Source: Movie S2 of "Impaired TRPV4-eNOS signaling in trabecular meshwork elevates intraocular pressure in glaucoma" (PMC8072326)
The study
The authors examine the calcium-permeable channel TRPV4 in the trabecular meshwork (TM), the eye tissue that controls aqueous humor outflow. They compare cultured primary TM cells from normal and glaucoma human donors, using drugs that activate or block TRPV4 and fluid flow.

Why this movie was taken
It most likely shows primary human TM cells from a normal donor, as one half of a normal versus glaucoma comparison. Cells are loaded with fluo-4 (greyscale, brighter when calcium rises) and imaged by spinning disk confocal microscopy with a 60x objective. Recordings of this type were usually made with cyclopiazonic acid (20 µM, blocks calcium uptake into internal stores) and the TRPV4 activator GSK1016790A (3 nM); whether and when these, or flow, were applied here is not stated. One panel; the printed clock runs from 0 to 79 s over 400 frames. Acquisition is described as 30 frames per second, so the file may be subsampled. No scale bar is given.

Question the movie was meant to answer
Does fluo-4 signal change in normal TM cells during the recording, and if so where, when and over what area?

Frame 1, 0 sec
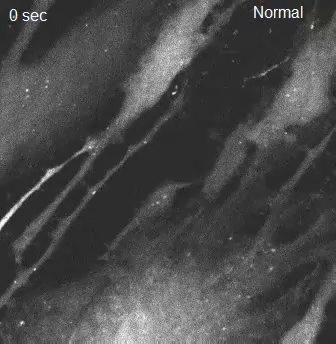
These are most likely trabecular meshwork cells from a normal donor, the contractile, phagocytic cells that line the eye's drainage beams and help set resistance to aqueous outflow. In the eye, pressure and flow strain them; TRPV4 channels in their membrane can then open and admit calcium, which in other work drives cytoskeletal and adhesion remodelling and nitric oxide signalling. Cytosolic calcium is normally held near 100 nM by plasma membrane extrusion and by SERCA pumps loading the ER. If cyclopiazonic acid is present, SERCA is blocked, so signals would come mainly from entry across the membrane, and local TRPV4 openings should appear as brief, confined fluo-4 flashes.

At the start, the cells lie roughly parallel, as cultured meshwork cells do, with broad spread bodies, spindle-shaped neighbours and long thin processes crossing cell-free gaps. Fluo-4 fills most cell bodies diffusely, with no sharply bounded patch that looks like local entry. One slender process is much brighter than its neighbours, but dye loading, cell thickness and focus affect single-wavelength fluo-4, so this need not mean higher calcium. The small bright puncta are probably dye trapped in organelles or debris. A resting state is plausible, but only change over time can test it.

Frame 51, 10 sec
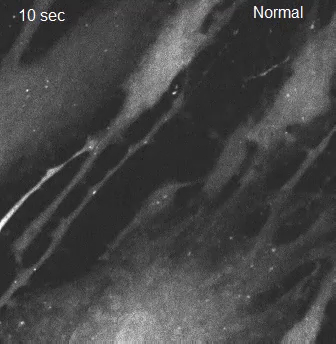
One slender process takes on a confined calcium load while the cell bodies stay quiet. The tapering process on the far side of the cell across the gap starts to brighten at about 2.5 seconds, peaks near 6.5 at roughly two and a half times its resting fluo-4 signal, and has largely dimmed by 10. The rise fills a stretch of the process and fades toward its ends, and neither the oblong cell nor the cell across the gap follows. A slow build over four seconds and a slower fall suggest that entry or release outpaced extrusion for several seconds, rather than one brief opening. A thin process has much membrane for its volume, so a modest TRPV4 current could produce this, but store release would look similar if SERCA is not blocked.

The cell bodies show no rise or spreading wave. Fluo-4 dims slightly in all of them during the first few seconds, which fits bleaching or slight focus drift better than a coordinated fall in calcium. The bright slender process and the puncta keep their relative brightness, which supports uneven dye loading or trapped dye, although a sustained calcium difference in the process remains possible.

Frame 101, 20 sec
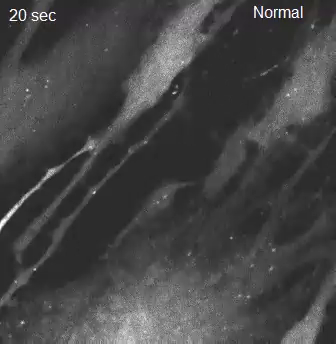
The process beyond the cell across the gap finishes clearing its calcium load, returning to a steady, dim fluo-4 level by about 12 to 14 seconds, and does not fire again by 20. The return to rest shows that extrusion, uptake or diffusion into the wider cell can empty this small volume once the source stops. The cell bodies stay near a steady cytosolic calcium level: none brightens on its own, no wave crosses between neighbours, and no new confined flash appears. If the TRPV4 agonist is present, channel openings elsewhere are too few, brief or small to lift fluo-4 visibly here. The apparent smooth patches in the broad cells and the fading of faint processes are video compression, so they should not be read as local calcium rises or falls.

The bright slender process has now kept its signal for 20 seconds, much longer than the load in the other process lasted, which further favours dye loading or geometry. The cells also hold their outlines and attachments, with no visible contraction or retraction, although calcium-driven remodelling would probably take minutes rather than seconds.

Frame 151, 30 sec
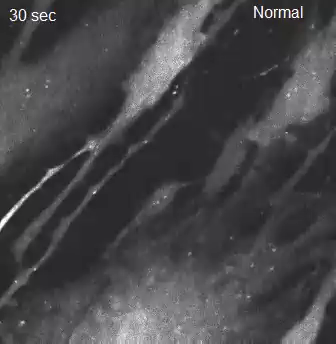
The large spindle-shaped cell and the cell across the gap begin a small, diffuse rise in cytosolic calcium, probably as entry or release starts to outpace clearance across their whole bodies. Between about 25 and 30 seconds the spindle's fluo-4 signal gains roughly 15% and the other cell's about 10%, while the small spindle at the lower cell's margin gains a similar amount and the broad cell beside the large spindle only about half as much. The bright puncta, which probably hold trapped dye, hardly change over the same period, so brighter illumination is a poor explanation. The shift is still small and coincides with changes in compression grain, so it remains tentative.

No confined flash appears along an edge or process, and no front passes between neighbours. The bright slender process gains only slightly. Steady outlines give no evidence of contraction.

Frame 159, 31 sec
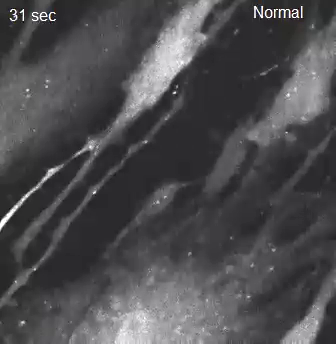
Every meshwork cell and process in view brightens together, so most of this step is probably an optical change rather than a calcium response. From 30 to 32 seconds the large spindle-shaped cell gains about 30%, but the cell across the gap, the oblong cell, the broad lower cell and the broad cell beside the spindle all gain 20 to 30%, and so does the spindle's own thin process. The bright puncta gain about as much, including specks lying in the cell-free gap that should not report cytosolic calcium. A calcium stimulus reaching all cells at once would not be expected to lift trapped dye and debris in proportion, whereas brighter illumination or a focus shift would. The gap stays dark simply because it holds no dye.

The large spindle exceeds the common step only slightly, so a real rise there may continue beneath it. No confined flash appears at a membrane edge, no front crosses between cells, and outlines are unchanged, so nothing in this second points to TRPV4 entry.

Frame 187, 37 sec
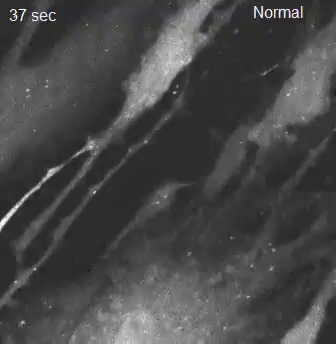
The shared brightening reverses, and it does so in every structure, so this is probably the optical change ending more than cells clearing a calcium load. From 32 to 37 seconds the large spindle-shaped cell, the cell across the gap and the thick centre of the broad lower cell lose about a quarter of their fluo-4 signal, the broad cell beside the spindle about a sixth, and the thin processes and trapped-dye puncta fall alongside them. The spindle ends close to its level at 30 seconds. Pumps and exchangers in separate cells would not be expected to act on the same schedule as debris dims, so this decay cannot be used to judge plasma membrane extrusion, SERCA uptake or TRPV4 inactivation.

The spindle falls somewhat more than the broad cell beside it, which leaves room for a small calcium component. A fine strand linking a slender process to the spindle cell becomes visible near 35 seconds as compression detail refreshes, so it is probably not new growth. No confined flash, travelling wave or contraction is visible.

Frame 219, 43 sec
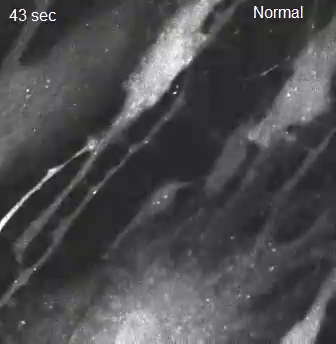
The large spindle-shaped meshwork cell probably begins a real but modest rise in cytosolic calcium on top of another shared brightening. Its fluo-4 signal is almost level to 39 seconds, lifts at about 40 and gains nearly 30% by 43. The small spindle at the lower cell's margin and the cell across the gap gain about 20 to 25%. The broad cell beside the large spindle and the trapped-dye puncta also brighten, by about 15 to 20%, so roughly half or more of the change is common to everything and probably optical. The excess in the spindles fits calcium gain outpacing clearance, with those cells more responsive or more strongly driven than the broad ones.

The excess is diffuse, with no flash at one edge, so entry through many TRPV4 channels or store release followed by diffusion would both fit. The start falls where compression detail refreshes, so its exact onset is uncertain. No contraction or intercellular wave is visible.

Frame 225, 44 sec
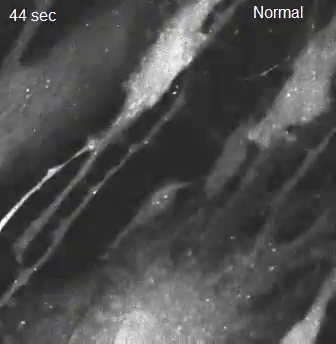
The small spindle-shaped meshwork cell at the broad lower cell's margin gains cytosolic calcium, while its larger neighbours barely change. Its fluo-4 signal climbs steadily by about a tenth within this second, through the whole body and without a front arriving from the lower cell, whose thick centre stays almost level. Because the other cells do not share the climb, it is more likely to be this cell's own entry or release than a change in illumination, although it is small.

The large spindle creeps up by only a few percent, so its calcium gain and clearance are probably close to balance at a level above that at 37 seconds. One second is too short to tell a plateau from a slow climb. No confined flash marks a local cluster of TRPV4 openings, and cell outlines show no contraction.

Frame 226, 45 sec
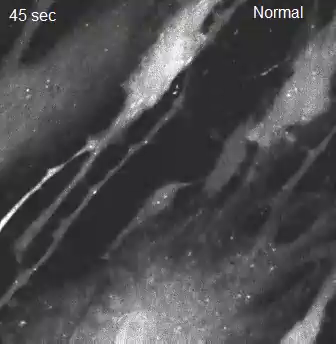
The meshwork cells do not visibly change here, because only a fifth of a second has passed since the last note. The large spindle-shaped cell keeps its raised fluo-4 signal through its body, and its long, thin process shows no front travelling outward, so nothing suggests a regenerative wave. So short a step cannot show whether calcium supply and clearance are balanced.

The small spindle at the lower cell's margin keeps the gain it has just made. Sharper grain in the broad lower cell, crisper slender processes and a newly visible fine tip beside the spindle all come with a compression refresh, so the tip is probably not new growth. No confined flash suggests clustered TRPV4 openings, and the unchanged attachments and outlines show no contraction.

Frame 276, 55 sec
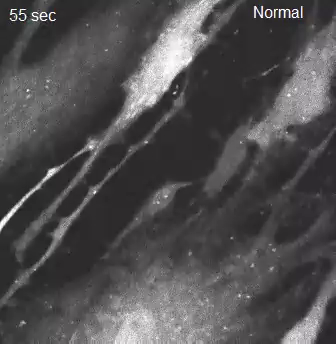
A slender meshwork cell process takes on an abrupt, confined calcium load, faster and stronger than the one in the far-side process early in the movie. The thickened part of the beaded process running beside the spindle cell's own process is quiet through 51 seconds, jumps to about three times its resting fluo-4 signal within roughly half a second, and peaks near 53 at almost four times rest. By 55 it has lost half of that rise, while the process to either side brightens later and less. This order fits a local load that spreads by diffusion along the narrow process as extrusion begins to clear it. A cluster of TRPV4 channels could supply it, and a thin process, with its large membrane area for its volume, would amplify even modest entry. A local store release remains possible if SERCA is not blocked. The neighbouring process does not follow, so nothing suggests spread between cells. The small spur beside the swelling probably became visible because it filled with signal, not because it grew.

The large spindle-shaped cell dips slightly around 50 seconds along with other cells, then turns upward just before 55, so its calcium probably remains raised.

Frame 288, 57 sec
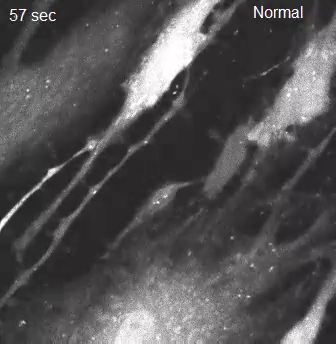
The large spindle-shaped cell, the cell across the gap and the oblong cell touching it all gain fluo-4 signal, while the confined event in the beaded process is ending. From about 55 seconds the spindle climbs until its mid-body is nearly saturated, so any local source or true peak there is hidden. The cell across the gap and the oblong cell, dim as it is, each gain about 30% relative to their own levels, in step, and the fork of the beaded process next to the spindle gains more. The broad cell beside the spindle gains only about 10%. These unequal rises suggest calcium entry or release outpacing extrusion in some cells more than others, perhaps through TRPV4. The parallel rise of the two touching cells could reflect a shared stimulus or coupling, and the frames cannot separate these.

The bright slender process and the spindle's own process dim over the same seconds. A simple gain increase cannot do that, but a focus shift toward the thick cell bodies could, so it may inflate the rise. The swelling in the beaded process fades almost to the level around it about four seconds after its peak, presumably by diffusion and extrusion. Outlines show no contraction.

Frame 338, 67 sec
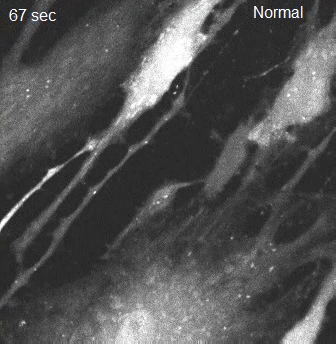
The meshwork cells stop gaining fluo-4 signal and hold a raised level, with the large spindle still near saturation. The cell across the gap and the oblong cell touching it reach their highest level around 58 seconds, then both lose about a tenth by 67, and the rounded, probably nuclear, centre of the broad lower cell dims a little. The broad cell beside the spindle does not fall, and the spindle's own process and the bright slender process recover some brightness meanwhile. Bodies dimming as thin processes brighten looks more like a small focus shift than like pumps lowering calcium, so a net excess of clearance over entry is not established. The signal persisting for ten seconds after the climb still fits continuing calcium supply, whether through TRPV4 or another route, better than one brief load.

The swelling in the beaded process is now as dim as the process around it and does not fire again in this interval, so its event was far shorter than the spindle's rise. No new confined flash or wave appears. Fine strands and striations in the broad cells sharpen with another compression refresh, so they give no evidence of growth or cytoskeletal remodelling, and cell outlines show no contraction.

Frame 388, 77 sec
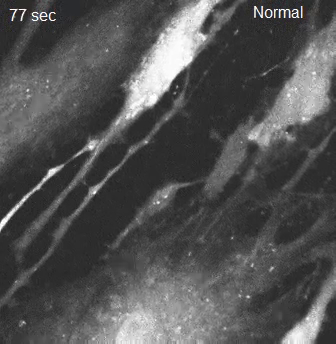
A second swelling on the beaded process takes on its own calcium load, while the one that fired at 52 seconds stays quiet. The new site lies further along the same process toward the spindle cell's body, where a fine spur reaches toward the spindle's process. Its fluo-4 signal steps up within about half a second near 69 seconds, sags by 72, then climbs to roughly twice its resting level by 75 and stays high. The adjoining process brightens less with distance on both sides, as diffusion would produce. One process can therefore generate local signals at more than one place, perhaps at separate clusters of TRPV4 channels or at thickenings that hold stores. The slower, stepped and sustained course suggests repeated or continuing entry or release here, unlike the single abrupt load at the first swelling.

The large spindle stays near saturation. The cell across the gap and the oblong cell brighten together by about a tenth to 73 seconds and dim together by 77, while the spindle's own process and the bright slender process do the reverse, so this swing is probably focus. Steady outlines show no contraction.

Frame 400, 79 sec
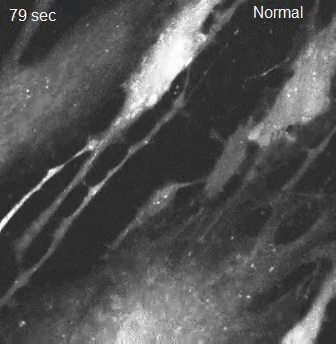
The meshwork cells end the recording with fluo-4 signal still raised in the large spindle-shaped cell. Its near-saturated mid-body shrinks slightly, and the cell across the gap, the oblong cell and the thick centre of the broad lower cell dim by a few percent. The thin processes brighten over the same two seconds and the broad cell beside the spindle holds level, so focus drift is a likelier cause than a shared fall in calcium.

The second swelling of the beaded process keeps its high signal, now about ten seconds after it first stepped up, with a graded brightness along the process to either side. Calcium supply there has probably continued, since the first swelling lost half its load in under two seconds.

Over the whole movie, the most secure calcium signals are three confined ones in thin processes; slow, cell-wide rises that differ between cells are also likely but are mixed with shared optical changes. In other work resting human meshwork cells showed no spontaneous calcium activity, whereas a TRPV4 agonist gave a slow rise and then fluctuations [PMC9008486]. These signals are compatible with TRPV4-mediated entry, but without a known drug time or a blocker the source remains unproven. No intercellular wave or contraction appeared.

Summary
Trabecular meshwork cells set cytosolic calcium by balancing entry, through TRPV4 among other channels, and store release against membrane extrusion and, unless cyclopiazonic acid blocks it, SERCA uptake. Fluo-4 reports the net result. In these cells, probably from a normal donor, the clearest calcium signals are three confined rises in thin processes. A process beyond the cell across the gap rose from about 2.5 seconds, peaked near 6.5 and cleared by about 12. One swelling of the beaded process fired abruptly at 52 seconds, peaked near 53 and faded by 57. A second swelling on that process stepped up at 69 and stayed bright to 79. Cell bodies changed more slowly. The large spindle and the cell across the gap rose a little before 30 seconds, by more than their neighbours after 40, and strongly from 55 to 58, when the spindle's mid-body nearly saturated; they stayed raised to the end. The pulse at 31 seconds and its fall by 37 appeared in every cell and also in trapped-dye puncta and debris, so it was probably mostly optical. No intercellular wave or contraction was visible.

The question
The movie answers it partly. Fluo-4 does change. Confined rises reach roughly two to four times the resting signal in short stretches of process: compare 2 with 6.5 seconds, 51 with 53, and 67 with 75. Cell-wide rises differ between cells: between 52 and 58 seconds the cell across the gap and the oblong cell gain about 40%, the broad cell beside the spindle about 10%. Their size is uncertain, because shared brightness changes, probable focus drift (bodies and thin processes change in opposite directions after 55 seconds) and saturation of the spindle all contribute. The source is not answered: with no stated drug or flow timing and no blocker, TRPV4 entry is only compatible with these signals. The companion glaucoma movie shows shared slow fluctuations but no comparable confined event, though it is one field with few thin processes.

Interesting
The confined events all occur in thin processes, and two arise at separate swellings of one process. I am confident of the events and their places, less of the cause: channels may cluster there, or a small volume may simply make modest entry visible. Fast uncompressed imaging, a TRPV4 antagonist, calcium-free medium and TRPV4 staining would distinguish these.

The two swellings behave differently. The first lost half its load in about a second and a half, while the second stepped up, sagged, climbed and stayed high for ten seconds. Repeated or continuing supply at the second is likely. Blocking TRPV4 or emptying the stores during the sustained phase would show which route maintains it.

The oblong cell and the cell across the gap, which touch, rise and fall in step from 55 seconds, although one is much dimmer. A shared stimulus, coupling or focus could explain it; I am sure of the parallel course, not the reason. A ratiometric dye with gap-junction block or dye transfer would test it. In arteries, a TRPV4 agonist gave local spikes followed by slow whole-cell rises that varied between endothelial cells [PMC6692577], a sequence worth testing for here.

